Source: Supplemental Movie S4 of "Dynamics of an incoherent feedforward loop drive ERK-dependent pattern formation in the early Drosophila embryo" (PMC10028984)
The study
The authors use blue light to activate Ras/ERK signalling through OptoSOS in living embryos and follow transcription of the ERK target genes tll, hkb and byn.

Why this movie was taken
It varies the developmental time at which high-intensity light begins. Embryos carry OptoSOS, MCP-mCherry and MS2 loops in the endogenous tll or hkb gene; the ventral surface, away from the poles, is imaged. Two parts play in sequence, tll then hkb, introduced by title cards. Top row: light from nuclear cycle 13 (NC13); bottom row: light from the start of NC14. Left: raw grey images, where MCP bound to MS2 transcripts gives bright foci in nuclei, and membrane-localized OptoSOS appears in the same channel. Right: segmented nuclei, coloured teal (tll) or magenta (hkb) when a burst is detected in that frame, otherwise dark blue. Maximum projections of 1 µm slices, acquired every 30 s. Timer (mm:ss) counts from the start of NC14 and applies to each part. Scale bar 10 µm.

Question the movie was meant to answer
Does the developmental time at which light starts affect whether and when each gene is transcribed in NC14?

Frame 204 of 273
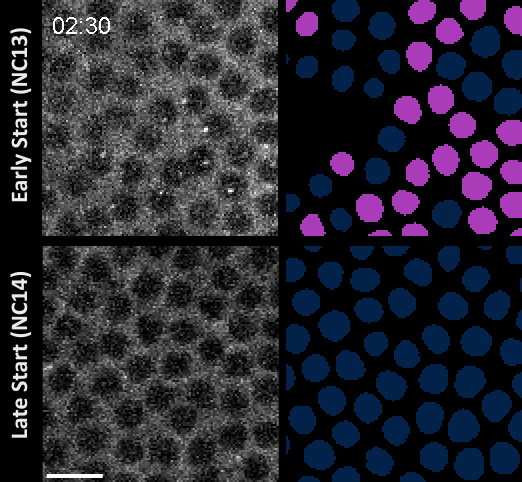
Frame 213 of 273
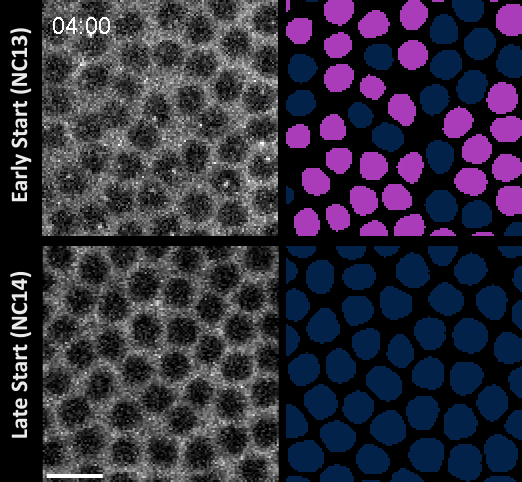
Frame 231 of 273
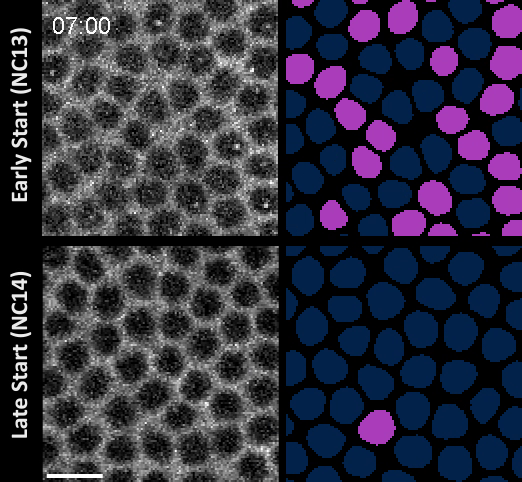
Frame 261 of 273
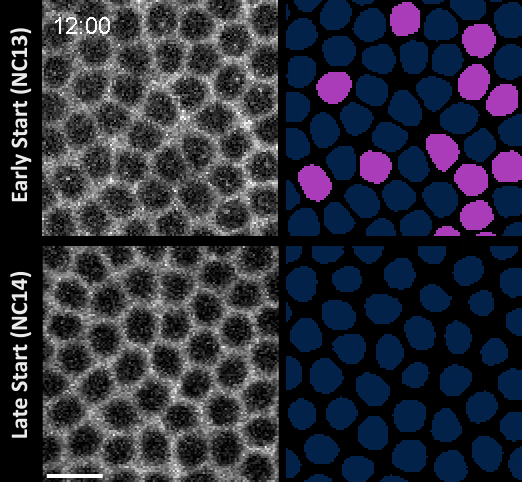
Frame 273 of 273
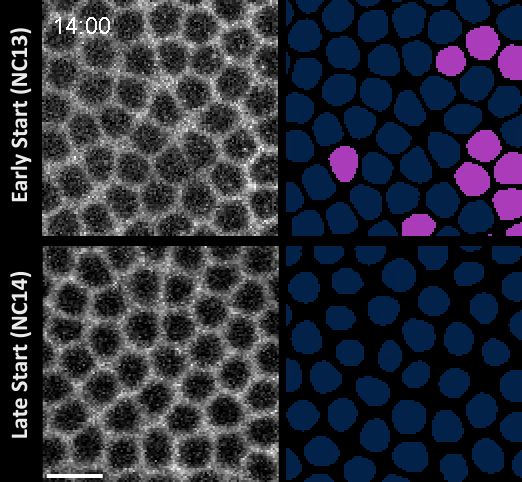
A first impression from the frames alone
The same NC14 light start that recruits most nuclei to tll almost abolishes hkb. Seen: late-start tll reaches about 37 of 46 nuclei by 4:30. Late-start hkb shows only isolated calls and is scored silent from 8:00 to 14:00, although its nuclei are well resolved and its OptoSOS mesh is clear. A delay like that of tll would have ended many minutes earlier. Inference: hkb may have a competence window that closes near NC14 onset, through lost activator, new repressor or changing chromatin. It may instead need ERK input before mitosis 13 or a longer exposure. By the end, the late embryo has had 14 minutes of light without rescue, which weakens a simple exposure-duration account.

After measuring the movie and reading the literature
Late light turns on tll but not hkb
When the ERK pathway is switched on by light only at the start of nuclear cycle 14, most nuclei in the filmed fly embryo soon transcribe tll but almost none in its hkb counterpart transcribe hkb; the source paper already reports this, and it fits hkb needing about 20 minutes of signal in a cycle where both genes fade by about 15 minutes.

What remains untested comes first: no experiment here gives equal lengths of light before and after mitosis 13, so the cause of hkb's silence is inferred. The silence itself is well supported, in one filmed embryo per condition and in the paper's mean of 3-5.

When strong Ras/ERK input begins at the start of nuclear cycle 14, tll responds: 3 of 43 nuclei at 3:00, 35 of 43 at 4:30. hkb does not: at most 2 nuclei per sampled frame, none after 7:30.

The coloured panel needed an independent check, because in the late-hkb row it does not match the grey panel. Masks and nuclei overlap at chance (IoU 0.32-0.33, against 0.69-0.79 elsewhere), outlines cut across cells, and no tested transformation restores the match. The published still looks the same. Individual magenta calls therefore cannot be traced to the nuclei shown. Finding nuclei directly in the grey images, a focus detector fires in 152 of 1165 nucleus-frames for early hkb but 5 of 1125 for late hkb, none of which persists to the next time point. The detector recovers only about a third of scored nuclei, so ordinary hkb activity is excluded but a uniformly dim response is not.

The proposed meaning holds less well. The first reader thought 14 minutes of light without rescue weakened an exposure-duration account. It does not: at high light hkb takes about 20-55 minutes to reach half of nuclei, tll about 8-10. NC14 also brings a shut-off. Late tll is silent by frame 130 under continuing light, early hkb falls threefold, and the paper reports both genes declining after about 15 minutes. A slow response starting at NC14 onset would run into that decline; I put this at about 70%. Capicua lingering at hkb after it has left tll is a plausible source of the slowness, but only a correlation.

Two things speak against a pure delay. The published late-hkb mean has a small hump near 7-8 minutes that falls again, and the few calls in this movie mostly fall at 6:00-7:30. Competence closing at NC14 onset, or a need for ERK before mitosis 13, therefore stays open. Against closure, hkb bursts well into NC14 in early-start embryos and mainly in NC14 in 4 of 7 low-light embryos, though all had earlier light.

The paper states, plots and explains the result. The finding is correct but already reported. What remains new is a caution about the late-hkb display, and the point that an NC14 start mixes response delay with mid-NC14 shut-off.

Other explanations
1) hkb-specific competence closing at NC14 onset (about 12%). For: sharp loss with an NC14 start; early small hump then decline; no equal-duration test. Against: early-start hkb bursts through 14:00 of NC14, and 4 of 7 low-light embryos express hkb mainly in NC14. Both had earlier light, so this shows competence only after earlier input.

2) Need for ERK before mitosis 13, such as cleared Cic, chromatin change or a relay (about 10%). For: every condition seen with strong hkb had NC13 light. Against: nothing direct; hard to separate from delay. The paper leaves signalling-dependent chromatin change open.

3) Weak OptoSOS or ERK in this embryo (about 4%). For: one embryo, display-scaled; OptoSOS varies and hkb depends on amplitude. Against: Fig 3C averages n=3-5 embryos and stays near 0-5%; embryos without visible SOS localisation were excluded.

4) Scoring or display artefact (about 4%). For: late-hkb masks do not match the grey panel; detector recall is only about a third, so dim foci could be missed. Against: the same detector gives 152 of 1165 in early hkb and 5 of 1125 in late hkb.

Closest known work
PMC10028984 (source, opened) is nearest: same comparison, plotted over several embryos, explained as an ERK-dependent delay rather than developmental time. Left as new here: only the display mismatch in the late-hkb row and the caution that an NC14 start confounds delay with mid-NC14 shut-off. PMC13252119 (opened, passages): low or brief ERK doses, tll and Abd-B; the passages read do not test hkb start time. Leads cited by the source, not opened and not found by searches: Johnson and Toettcher 2019 (hkb RNA high only after light over 30 min), Keenan 2022 (endogenous loss of tll/hkb input sensitivity) and McFann 2021 (light spanning late NC13/early NC14 best suppresses furrowing) (searches 30, 35, 36).

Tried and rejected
First focus measurement used displayed masks at a fixed offset and seemed to show bright signal in late-hkb nuclei; this was cytoplasm inside misregistered masks, and shifting them did not fix it. Searched for a shift, flip, rotation, scale, other time or other panel of this movie aligning the masks; none did. Unseen fields or embryos cannot be tested. Frames 141-142 counts are title text and were ignored. Injection and recall tests showed the detector is insensitive to dim spots, so absence is claimed only for ordinary or bright activity.

